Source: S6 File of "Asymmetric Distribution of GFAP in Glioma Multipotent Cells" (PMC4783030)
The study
The authors use immunofluorescence and live imaging to examine where GFAP is located during mitosis in multipotent cells cultured from human glioblastoma and in mouse neural stem cells.

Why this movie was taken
It is one of several live recordings of mGb4 cells, a clonal human glioblastoma line, made to follow GFAP directly without antibodies. Cells were co-transfected with human GFAP fused to EGFP (green) and H2B-mCherry (red, nuclei/chromatin) and imaged from about 48 h later on poly-D-lysine/laminin-coated glass at 37°C and 5% CO2. The construct is probably GFAP alpha (hGFAPα-EGFP-N3), but the caption does not specify it. Confocal stacks (40x oil objective, 0.5–1 µm z-spacing) are merged into one projection; single panel with both colours overlaid. The printed clock (days, hours:minutes:seconds) runs from 0 to about 43 min. Scale bar 10 µm. The file has 40 frames, about 24 of them distinct.

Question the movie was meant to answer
How is GFAP-EGFP distributed within a cell as it divides, and between the two daughter cells?

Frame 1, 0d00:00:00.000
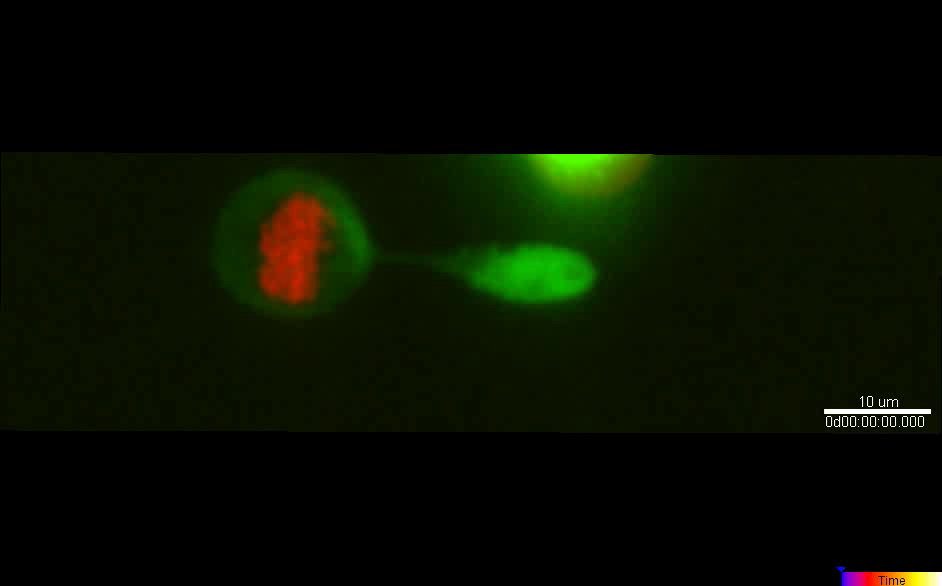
This human glioblastoma cell is in mitosis, probably late prometaphase or metaphase: its H2B-mCherry chromatin is condensed into a thick, slightly ragged band about 10 µm long, and the cell body has rounded to roughly 15 µm. GFAP, the intermediate filament protein of astrocytes and neural stem cells, normally forms a cytoplasmic network that supports cell shape and long processes. From other work, mitotic kinases such as CDK1, Aurora B and Rho-kinase phosphorylate GFAP and loosen its filaments, so the network can be remodelled and divided.

Here GFAP-EGFP is mostly faint and diffuse in the rounded body, with no resolved filaments, but it is enriched in a crescent beneath the cortex on one side. From that side a thin strand leads to a swelling about 12 µm long, rich in GFAP-EGFP and without visible H2B. This is probably a process the cell kept while rounding, holding much of its GFAP, though an adjoining cell lacking H2B-mCherry is possible. The spindle is unlabelled, but the band lies roughly across the process axis, so segregation would probably run along it, giving one daughter the crescent and process. The movie tests whether GFAP is then shared equally or inherited unequally.

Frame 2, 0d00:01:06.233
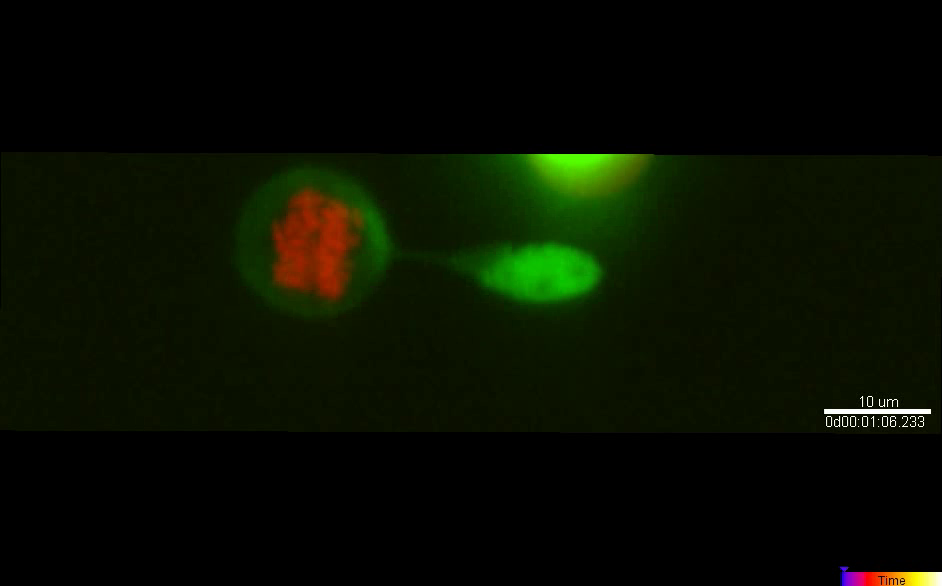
The cell has entered anaphase: its chromatin has resolved into two roughly parallel H2B-mCherry plates, about 3 µm apart centre to centre, with a narrow, incomplete gap between them. Separase has presumably cut the cohesin joining sister chromatids, letting spindle microtubules pull them apart. The plates are still ragged and some chromatin lies outside the process-side plate, perhaps trailing arms or chromosomes projected from other depths. Since the band was already thick at time zero, that frame may have caught the start of anaphase rather than prometaphase or metaphase.

Segregation does run along the process axis, so one chromatin set is heading toward the GFAP crescent. GFAP-EGFP itself has barely redistributed: the crescent persists on that side and the swelling remains rich in it. The body is still round with no furrow, but has moved about 2 µm toward the nearly stationary swelling, perhaps because the tethering strand is under tension.

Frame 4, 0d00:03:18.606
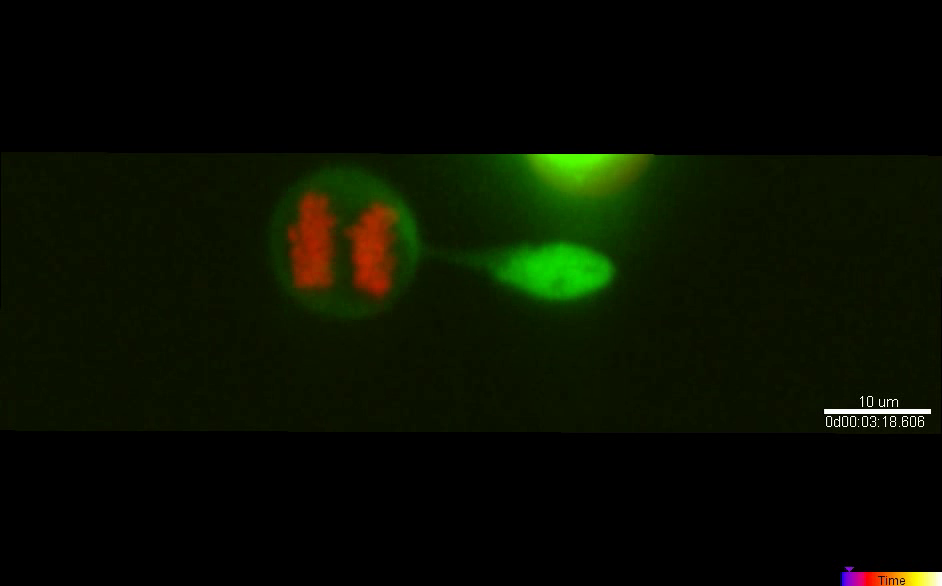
Anaphase is progressing cleanly: spindle microtubules are presumably still drawing the sister chromatids poleward, as the H2B-mCherry plates are now almost 6 µm apart centre to centre, up from about 3 µm, a little over 1 µm per minute. Most stray chromatin has joined the plates; short projections still face the gap, probably lagging arms, but no bridge spans it. The body remains a 14 µm sphere without a furrow while both plates near the cortex, so movement to the poles (anaphase A) probably dominates, although spindle elongation inside the sphere cannot be excluded.

GFAP-EGFP still shows no band between the plates. A thinner, fainter crescent remains beside the process-side plate, and the swelling stays much richer.

The body has advanced another 3 µm toward the swelling, which itself moved a little over 1 µm in the same direction while the neighbouring bright cell stayed put. Strand tension alone would have pulled the swelling back, so traction farther along or loose attachment may contribute.

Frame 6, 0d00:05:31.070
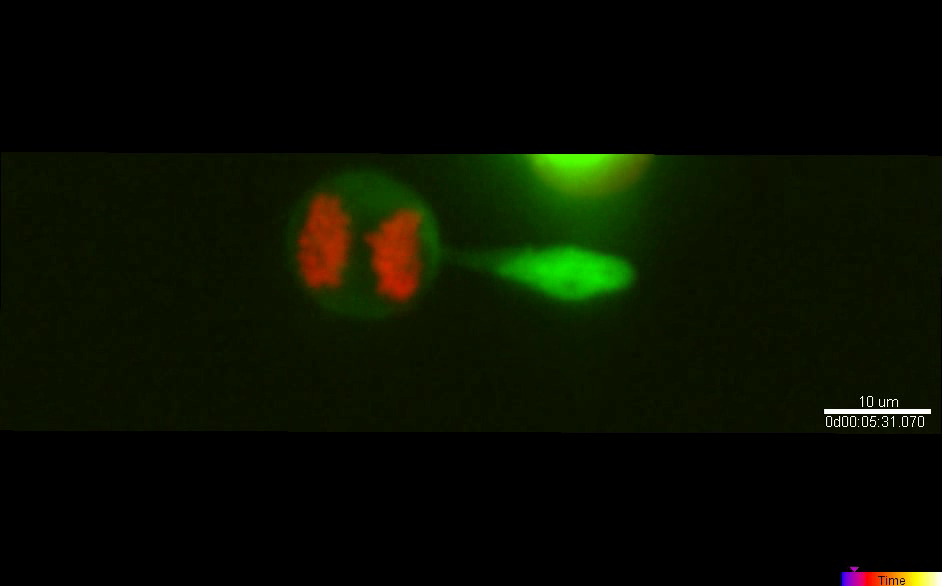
Poleward segregation is slowing as the chromatin runs out of room inside the round cell. The H2B-mCherry plates are now just under 7 µm apart centre to centre, a gain of about 1 µm in 2.2 min, or roughly half the earlier rate. The plate away from the process lies about 1 µm from the cell edge, so much further separation will probably need the cell to elongate with its spindle (anaphase B). The body is still a sphere of about 14 µm with no furrow, and the gap is free of chromatin bridges.

GFAP-EGFP remains unequal: the weak crescent stays on the process side, the rest is diffuse, and no equatorial band has formed.

The body and the leading tip of the swelling both advanced about 2 µm while the neighbour stayed put. The swelling has become longer, slimmer and more pointed ahead, which favours traction at its far end. Moving in step strengthens the case for a physical link, but does not prove they are one cell.

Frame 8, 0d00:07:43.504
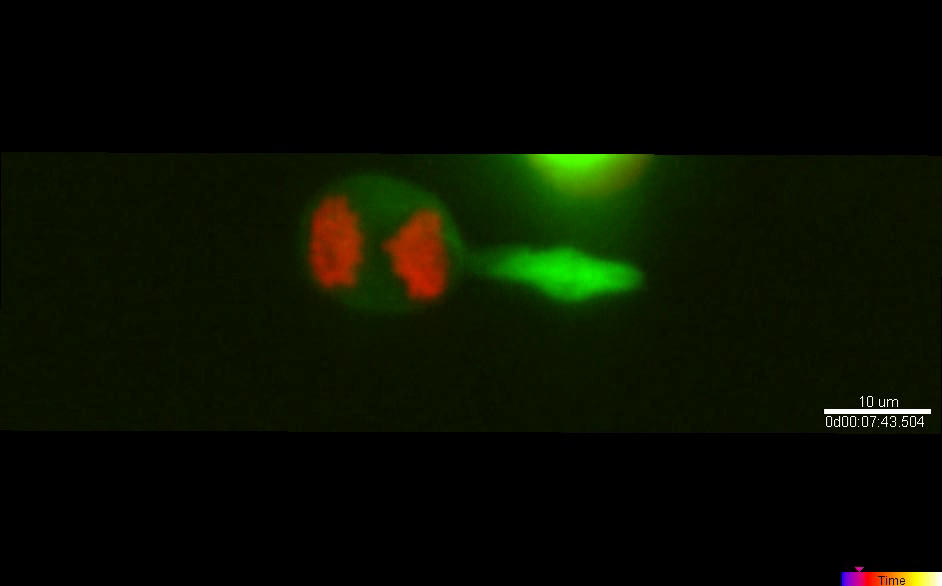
The cell is beginning to elongate along its division axis, as expected once anaphase B spindle elongation takes over from movement to the poles. The H2B-mCherry plates are almost 8 µm apart centre to centre, a further gain of about 1.1 µm, so they keep the same pace of roughly 0.5 µm per minute. The body has changed from a 14 µm sphere to an ovoid about 15 by 13 µm. Each plate has moved about as far as the cortex beside it, so the added separation matches cell lengthening. Sliding midzone microtubules probably contribute, but the body is drawn out mainly at the strand's base, so pulling through the process could too. No furrow is evident; a chromatin wedge points into the gap without bridging it.

GFAP-EGFP is still unequal and forms no equatorial band. The weak crescent now follows the cortex into the strand's base, strengthening the case for one continuous cell. The strand is shorter and its GFAP signal reaches closer to the body, perhaps because the strand is widening or GFAP is moving into it; the projection cannot separate these.

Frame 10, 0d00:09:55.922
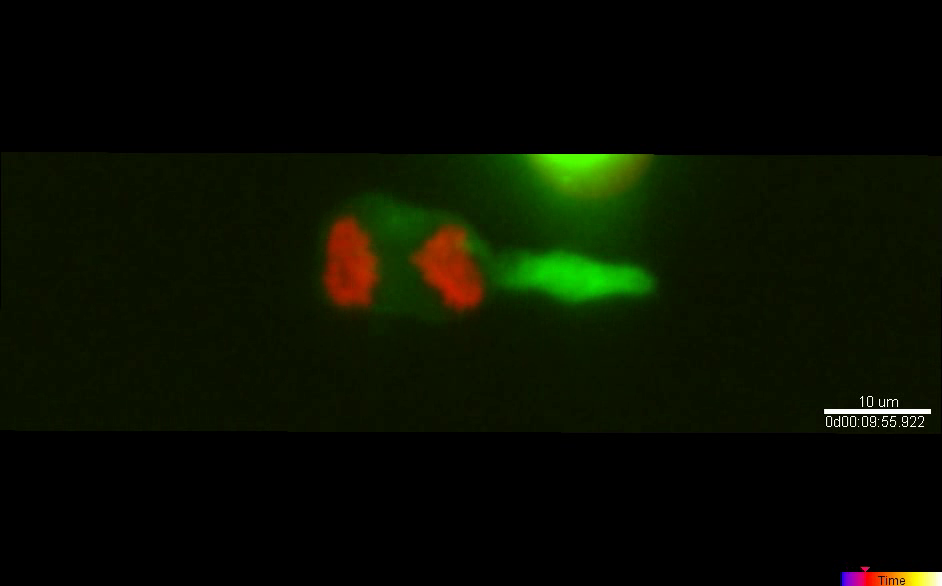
The cell is now clearly in anaphase B: the H2B-mCherry plates are about 9.4 µm apart, a gain of some 1.4 µm, slightly faster than before, as the body lengthens to roughly 16 by 12 µm. Midzone microtubule sliding is probably the main driver. Both plates moved toward the process, the nearer one farther, so elongation is superimposed on movement of the whole cell. The body has also shifted sideways into line with the process, and the process-side plate has tilted.

The cortex between the plates has flattened, with at most a shallow dent on one side. This may be the start of RhoA-driven actomyosin contraction, but it is not yet a definite furrow.

GFAP-EGFP remains far richer in the process, whose bright part now almost abuts the body as the strand shortens. The crescent has become a short streak leading into its base. A new GFAP-EGFP patch has appeared at one side of the equator, beside the shallow dent and clearly brighter than the cytoplasm opposite. It does not span the cell, but it sits where a furrow would begin, so some GFAP may be gathering at the future cleavage site.

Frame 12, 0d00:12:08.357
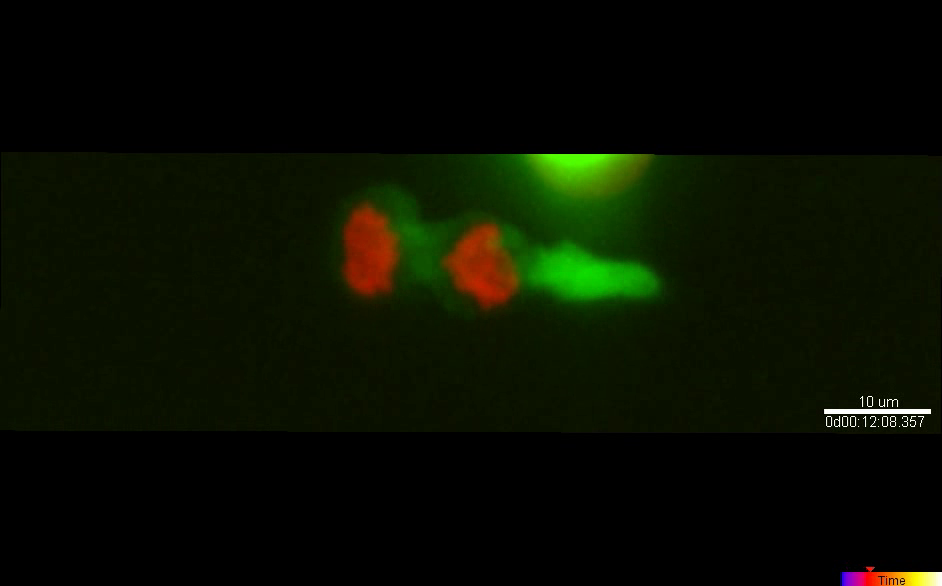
Cytokinesis has begun: a cleavage furrow now indents both sides of the cell, narrowing its middle from about 11 µm to roughly 6 µm in 2.2 min. An actomyosin ring activated by RhoA is presumably doing this, and the earlier flattening was probably its onset. The H2B-mCherry plates are about 10.6 µm apart and no chromatin spans the neck, so the furrow is closing between separated sets.

GFAP-EGFP is enriched in the neck, about twice as bright there as in the cytoplasm of either half outside the process side, and brightest toward the flank where the equatorial patch lay. A soluble protein should fade as the neck thins, so some GFAP is probably being gathered or held at the furrow. Aurora B and Rho-kinase phosphorylate GFAP in dividing astrocytoma cells [PMC6927689], which in other work favours filament disassembly; whether this neck GFAP is filamentous is not resolved.

Most GFAP-EGFP remains in the process, now almost touching the near daughter. That daughter's chromatin advanced about 3 µm while the process tip gained only 0.5 µm, and the GFAP-rich part became shorter and broader. The process is probably being drawn into or compressed against this daughter, which favours unequal inheritance.

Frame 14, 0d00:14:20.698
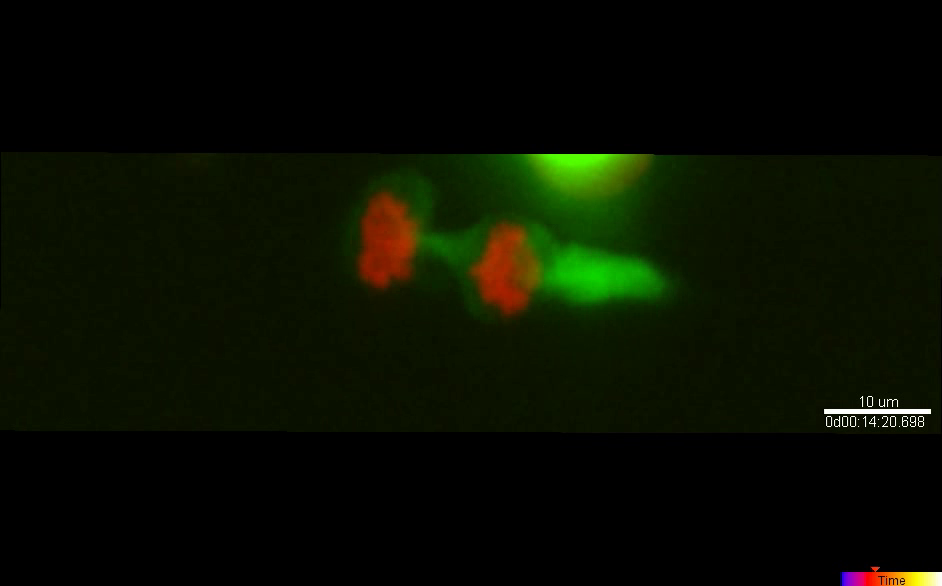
The contractile ring has nearly completed ingression. The neck between the daughters has narrowed from about 6 µm to a tapered bridge about 2 µm wide at its thinnest, presumably as actomyosin compacts the spindle midzone toward a midbody. Ingression looks lopsided, with one flank cutting in farther than the other, which is common in adherent cells. The daughters are still connected: GFAP-EGFP runs through the bridge, so this is late furrowing rather than abscission. The H2B-mCherry masses are about 11.5 µm apart, still condensed, and no chromatin lies in the bridge.

The bridge keeps its GFAP-EGFP although it is now much thinner, and is still brighter than the cytoplasm on either side, strengthening the case that GFAP is held at the cleavage site rather than passively filling it. The signal flares into the near daughter and also meets a fainter streak along the far daughter's furrow-facing side.

The near daughter, advancing about 2 µm, has closed the gap to the process. Dense GFAP-EGFP now abuts its chromatin and seems to overlap it in projection, suggesting that the process is merging into this daughter. The far daughter holds only faint signal, strengthening the case for unequal inheritance.

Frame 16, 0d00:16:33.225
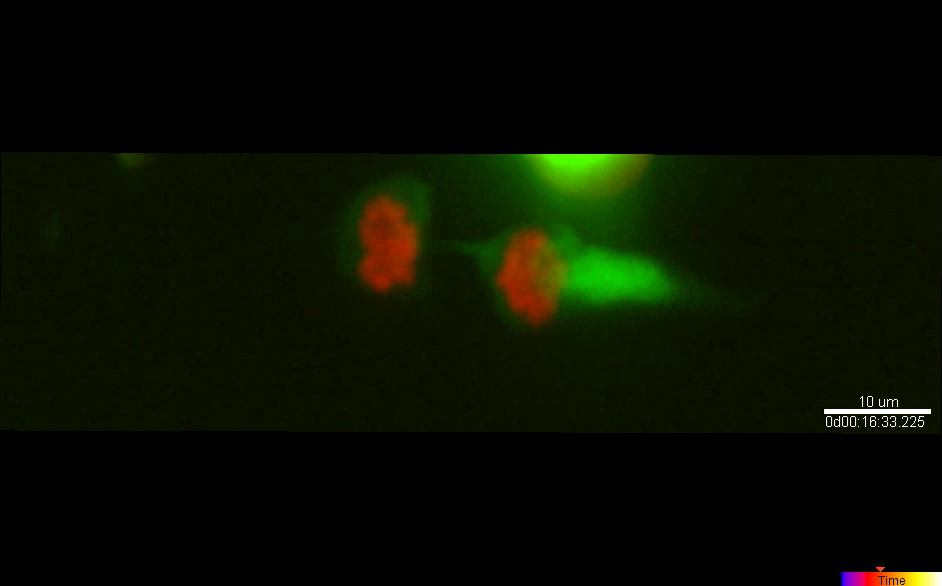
Furrowing is essentially complete, leaving the daughters joined at most by a thin bridge. The broad taper between them has collapsed into a faint thread, whose GFAP-EGFP flares into the near daughter and fades within about 1 µm of the far one. That fade does not show abscission, which in other cells usually comes much later; an unlabelled midbody could still hold the bridge. The GFAP enriched in the neck is no longer at the cleavage site, and what remains visible sits mostly in the near daughter's tail. Its hold on the furrow was therefore brief, and this daughter probably drew back much of it.

The H2B-mCherry masses, still condensed, are now about 14 µm apart, but the far one hardly moved. The near daughter moved about 2 µm toward the process, so its migration probably now drives separation more than the spindle does.

Beyond the dense GFAP, a faint tapering extension now reaches about 6 µm farther, either newly grown or newly filled, consistent with traction ahead. The dense part has shortened and overlaps more of the near daughter's chromatin in projection, further supporting unequal inheritance.

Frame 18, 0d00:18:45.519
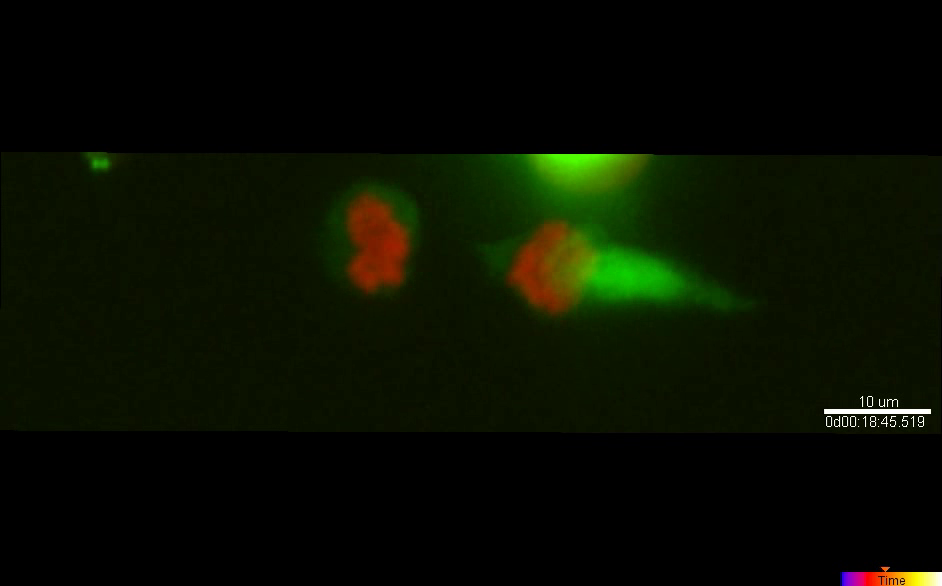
The daughters are moving apart as nearly separate cells, probably in telophase. Their H2B-mCherry masses are now about 16.5 µm apart, a gain of nearly 3 µm. The near daughter made about 2 µm of this by advancing toward its process. The far one, nearly still before, moved about 1 µm the opposite way and looks rounder, perhaps recoiling as the bridge thinned or lost tension. The GFAP-EGFP thread is gone, leaving a short, blunter tail on the near daughter. This fits retraction of cytoplasm from the bridge, but an unlabelled midbody link could remain, so abscission is not shown.

The near daughter's chromatin has widened from about 6 to 8 µm, through tilting or early decondensation; the far mass is still compact and lobed.

GFAP-EGFP now fills the leading extension more strongly, while its tip gained only about 1 µm, so GFAP has probably moved into an existing process. Dense GFAP overlaps more of the near chromatin in projection, and the far daughter keeps only faint signal, reinforcing unequal inheritance.

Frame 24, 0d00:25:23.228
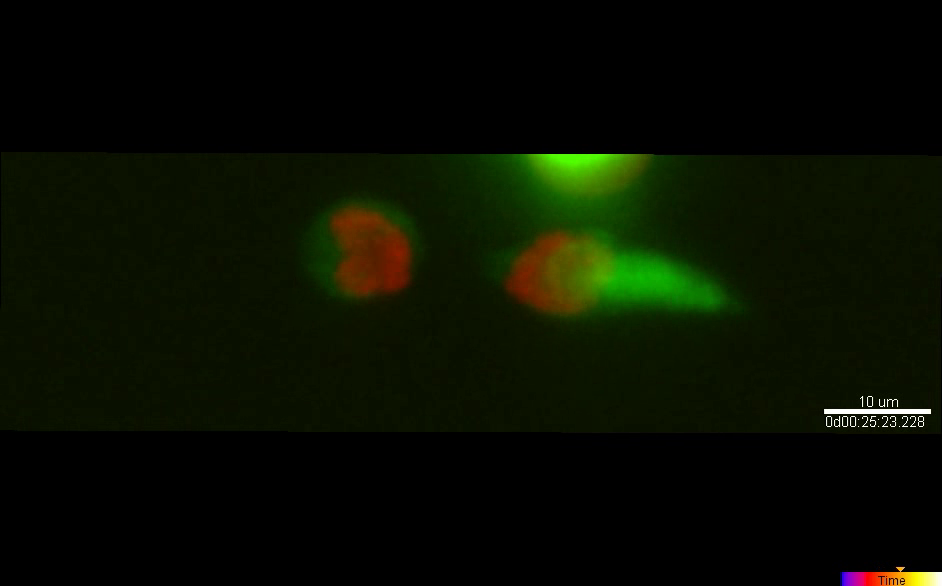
Both daughters are rebuilding interphase-like nuclei, placing them in telophase. The far chromatin has widened from about 6 to 7.5 µm and now curves around a cleft facing away from its sister. That is the pole side, where the unlabelled centrosome probably sits. The near mass has lengthened from about 8 to 10 µm, with smoother edges. Decondensation and nuclear envelope reassembly probably underlie both changes, although flattening or rotation could contribute.

Separation has slowed sharply, gaining only 1–1.5 µm in 6.6 min. The near chromatin's rear edge barely moved while its front advanced, so this is mostly expansion rather than the earlier migration. Its faint rear tail has shrunk further, and no bridge is visible.

The near daughter's process has become blunter because GFAP-EGFP now fills it about 3 µm farther out, while its tip has stayed within about 1 µm of its earlier position. Outgrowth has therefore paused as GFAP moves into the process already there. GFAP also overlaps more of the near chromatin in projection, while the far daughter has only faint, diffuse signal, so inheritance remains unequal.

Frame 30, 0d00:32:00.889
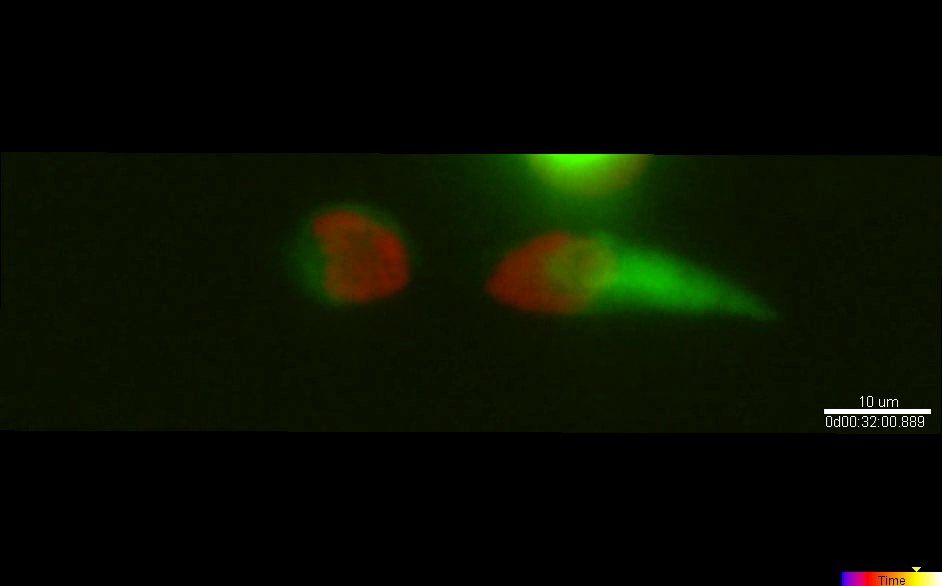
Both daughters continue to rebuild their nuclei, and the near daughter is respreading along its process. Its chromatin has lengthened from about 10 to 12 µm, almost entirely rearward, while the far mass has widened from about 7.5 to 9 µm toward its pole. The H2B-mCherry signal also looks thinner and smoother, so decondensation and nuclear growth probably contribute alongside flattening. The centres of the two masses remain about 18 µm apart, so the daughters have stopped separating.

The process has steadily extended about 3 µm and sharpened, with GFAP-EGFP following nearly to its tip, so outgrowth has resumed after its pause. Renewed adhesion and microtubule or actin-driven outgrowth probably lead, with GFAP filling in behind.

GFAP-EGFP covers the front half of the near chromatin, probably above or below it, but has not spread rearward. The far daughter shows slightly more signal in its pole-side cytoplasm, perhaps gathering near the centrosome as the nucleus displaces cytoplasm, yet inheritance remains strongly unequal.

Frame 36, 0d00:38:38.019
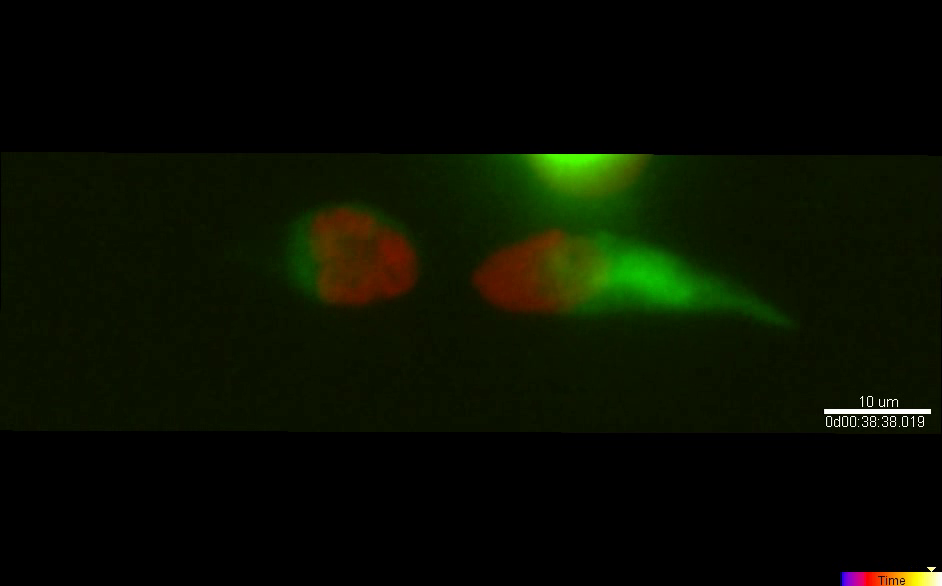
The daughters have stopped moving apart and are respreading while their nuclei keep maturing. The near chromatin shifted back by about 1 µm within the first two minutes, then held, and the centres of the two masses are now about 17 µm apart, down from about 18. The process tip slipped back slightly at the same time, so the near daughter probably relaxed rearward as a unit; pull through an unseen midbody bridge is possible. Its tip then extended about 2 µm, probably on renewed adhesion and actin or microtubule outgrowth.

GFAP-EGFP is now brightest at the process base beside the nucleus, while the distal part has become thinner and dimmer. The network may be regathering near the nucleus, or the slimmer process may simply hold less protein.

The far nucleus has widened to about 10 µm and its pole-side cleft is narrower, consistent with continuing decondensation, though it remains lobed. A very faint GFAP-EGFP haze beyond its pole side may mark a new process. Its total signal remains low, so unequal inheritance has persisted over 20 min after furrowing.

